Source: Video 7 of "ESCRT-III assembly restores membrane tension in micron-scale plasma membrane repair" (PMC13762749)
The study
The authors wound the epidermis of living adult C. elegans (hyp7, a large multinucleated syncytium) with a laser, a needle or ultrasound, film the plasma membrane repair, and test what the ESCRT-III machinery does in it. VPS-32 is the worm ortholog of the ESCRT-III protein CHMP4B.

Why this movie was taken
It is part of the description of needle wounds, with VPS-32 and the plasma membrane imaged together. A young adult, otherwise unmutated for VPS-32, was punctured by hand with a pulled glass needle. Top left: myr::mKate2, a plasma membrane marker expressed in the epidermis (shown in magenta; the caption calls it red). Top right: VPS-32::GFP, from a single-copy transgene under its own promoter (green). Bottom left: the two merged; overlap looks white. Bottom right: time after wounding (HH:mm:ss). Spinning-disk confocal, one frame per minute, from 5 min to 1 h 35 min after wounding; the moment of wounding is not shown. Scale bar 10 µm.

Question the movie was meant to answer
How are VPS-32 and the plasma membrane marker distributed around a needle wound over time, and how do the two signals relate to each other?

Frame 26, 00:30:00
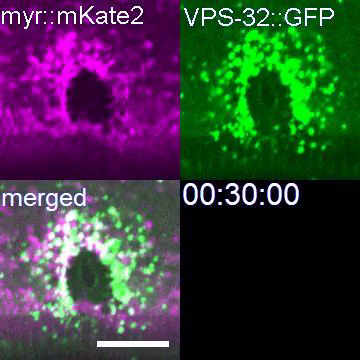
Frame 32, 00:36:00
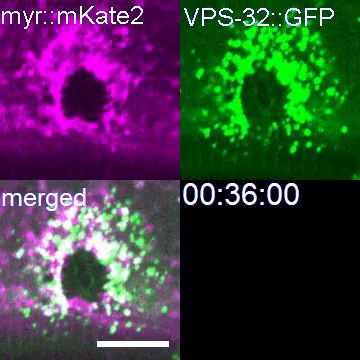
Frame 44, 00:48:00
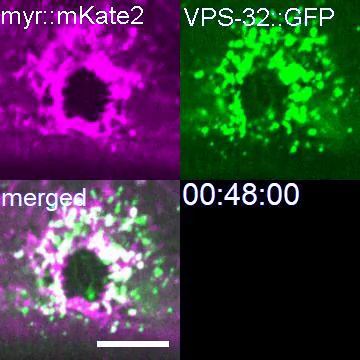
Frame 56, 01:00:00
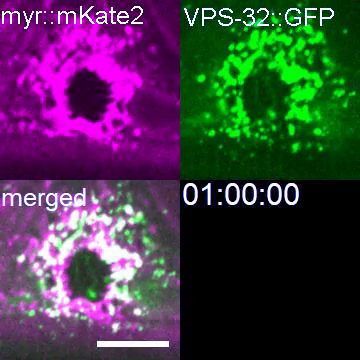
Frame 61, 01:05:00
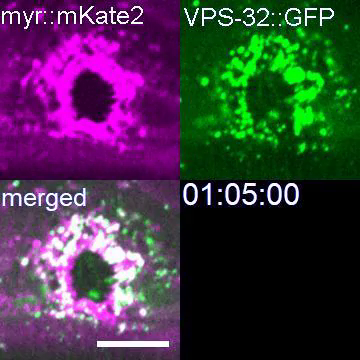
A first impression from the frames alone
One sector reverses the order: membrane first, VPS-32 later, where the rim meets a differently organised strip of tissue. Seen: myr::mKate2 borders this side by about 30 min and thickens with few VPS-32 puncta. VPS-32 becomes a dense row only after about 65-70 min. This side lies against a straight strip with smoother signal, faint fine striations and few puncta. Inference: that strip may be a tissue boundary (seam or muscle edge) where hyp7 has a different thickness or endosome supply, so the local route would be membrane delivery or fusion first and ESCRT-III processing later. If so, VPS-32 build-up is not a prerequisite for local membrane accumulation.

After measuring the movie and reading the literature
One wound side gains membrane before dense VPS-32
Around one needle wound in worm skin, the repair protein VPS-32 builds up before the membrane marker along most of the edge, but along the single stretch facing a straight, particle-poor strip the membrane marker builds up first; why is untested, and the only other comparable wound gives a mixed answer.

What cannot be tested comes first: there is no tissue marker, no z-stack and no sector timing after VPS-32 loss, so the cause of the pattern and the claim that VPS-32 is not required are open. This is one wound.

The pattern itself is in the pixels. I outlined the gap in each frame and measured both signals in 24 rim sectors. In 20 of 24, VPS-32 reaches half its rise 6-22 min before the membrane marker. In 4 of 24, all facing the straight strip, membrane comes first: 31-35 min against 42-52 min. At half-rise this holds in five of five rim widths, but the lag shrinks to 4 min in the innermost rim.

Two measurements weaken it. At a 25% level, raw GFP is not later in any rim; removing the brightening shared with the strip turns this into a near tie. And the dense VPS-32 row at 69-73 min coincides with a change of plane or tilt, so the 40 min delay may be partly optical. The safe statement is that dense VPS-32 lags membrane here, by about 4-10 min at half-rise; small puncta are present early.

The first reader proposed a tissue boundary with a different supply of VPS-32. The strip does carry fewer puncta, 2.0 against about 5 per 1000 px, and its look fits thin epidermis over muscle (inference; anatomy). The only other two-colour wound I could test, Video 6, is mixed. A VPS-32 row forms on its strip edge by 12 min, long before membrane marker rises there at about 50 min, which goes against a strip rule. Its inner rim on the same side is nearly simultaneous, with membrane 4 min ahead at half-rise. That is 0 of 1 clear repeats.

I favour a local shortage of VPS-32 carriers while membrane marker closed along the edge (about 50%). A dent or tilt is the main rival (about 30%): this side was dim and without fine contrast until 25 min. Against it, membrane is sharp from 32 min while VPS-32 stays low.

The paper describes overall overlap of the two signals and does not mention order by side in the passages read; its figures could not be opened. Its polymerization mutants have fragmented membrane label, which argues against calling VPS-32 unnecessary. No paper found reports a local reversal. Two-colour z-stacks of several needle wounds at known distances from muscle would decide it.

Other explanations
1. Depth, dent or tilt (about 30%). For: until 25 min mKate2 in this sector is dim and has little fine contrast (2.8-6.1 vs 4.2-14.7 on the flanks), GFP is dimmer too (50 vs 67-69 at 5 min), and the second GFP step overlaps a plane change. Against: refocusing should reveal both channels, yet from 32 min membrane is sharp here while GFP stays low, unless VPS-32 lies at another depth. Stacks had 0.5 µm steps; I found no statement whether this video is one plane or a projection.
2. Fixed tissue rule, strip side always membrane first (about 12%). Against: Video 6 strip-edge GFP row goes 63 to 125 from 3 to 12 min while mKate2 stays 59-71 to 40 min (half-rise 30 vs 60.5). For, or at least not against: the Video 6 inner rim on that side has GFP 25/50/75% at 47.5/58.5/64.5 and mKate2 47.5/54.5/69.5 min, i.e. tied at 25%, membrane 4 min first at half, GFP first at 75%. The other sides of Video 6 were not timed.
3. Display, saturation or threshold (about 8%). mKate2 saturates and the order depends on the level chosen: reversed at 50% and 75%, not at raw 25%. The same display gives VPS-32 first in 20 of 20 other sectors.
4. Thin VPS-32 film below detection: not excluded.

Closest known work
PMC13762749 (opened; nearest): same wound movie, treated as concurrent and overlapping; incomplete ring acknowledged in review history. New here: the local order in one sector. PMC7043892 (opened, passages): lateral hyp7 versus the thin part over muscle with hemidesmosomes and different actin and microtubules; wounds in lateral epidermis; the passages read contain no VPS-32 or order by side. Not opened, abstracts only: PMC10010689 (regional epidermal membrane architecture), PMC7855202 (review of worm wound repair), PMC6080951 (ESCRT-III arrives after most membrane bending in HIV-1 budding; different site and scale).

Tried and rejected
Duplicate frames: none (all frame differences at least 4.5). Rim width: sign at half-rise unchanged in 5 of 5 rims, but raw 25% level not reversed in 5 of 5. My first draft said that 25%, 50% and 75% agreed, that 19 of 20 other sectors were VPS-32 first, and that Video 6 was simply opposite; all three were wrong and are corrected here. Videos 2 and 3 show early GFP rows at straight edges of the damaged area by eye, without membrane marker. Searches for regional wound repair in worm epidermis found no sector-order report. Not run: timing of the other sides of Video 6; a formal background-corrected sector map.

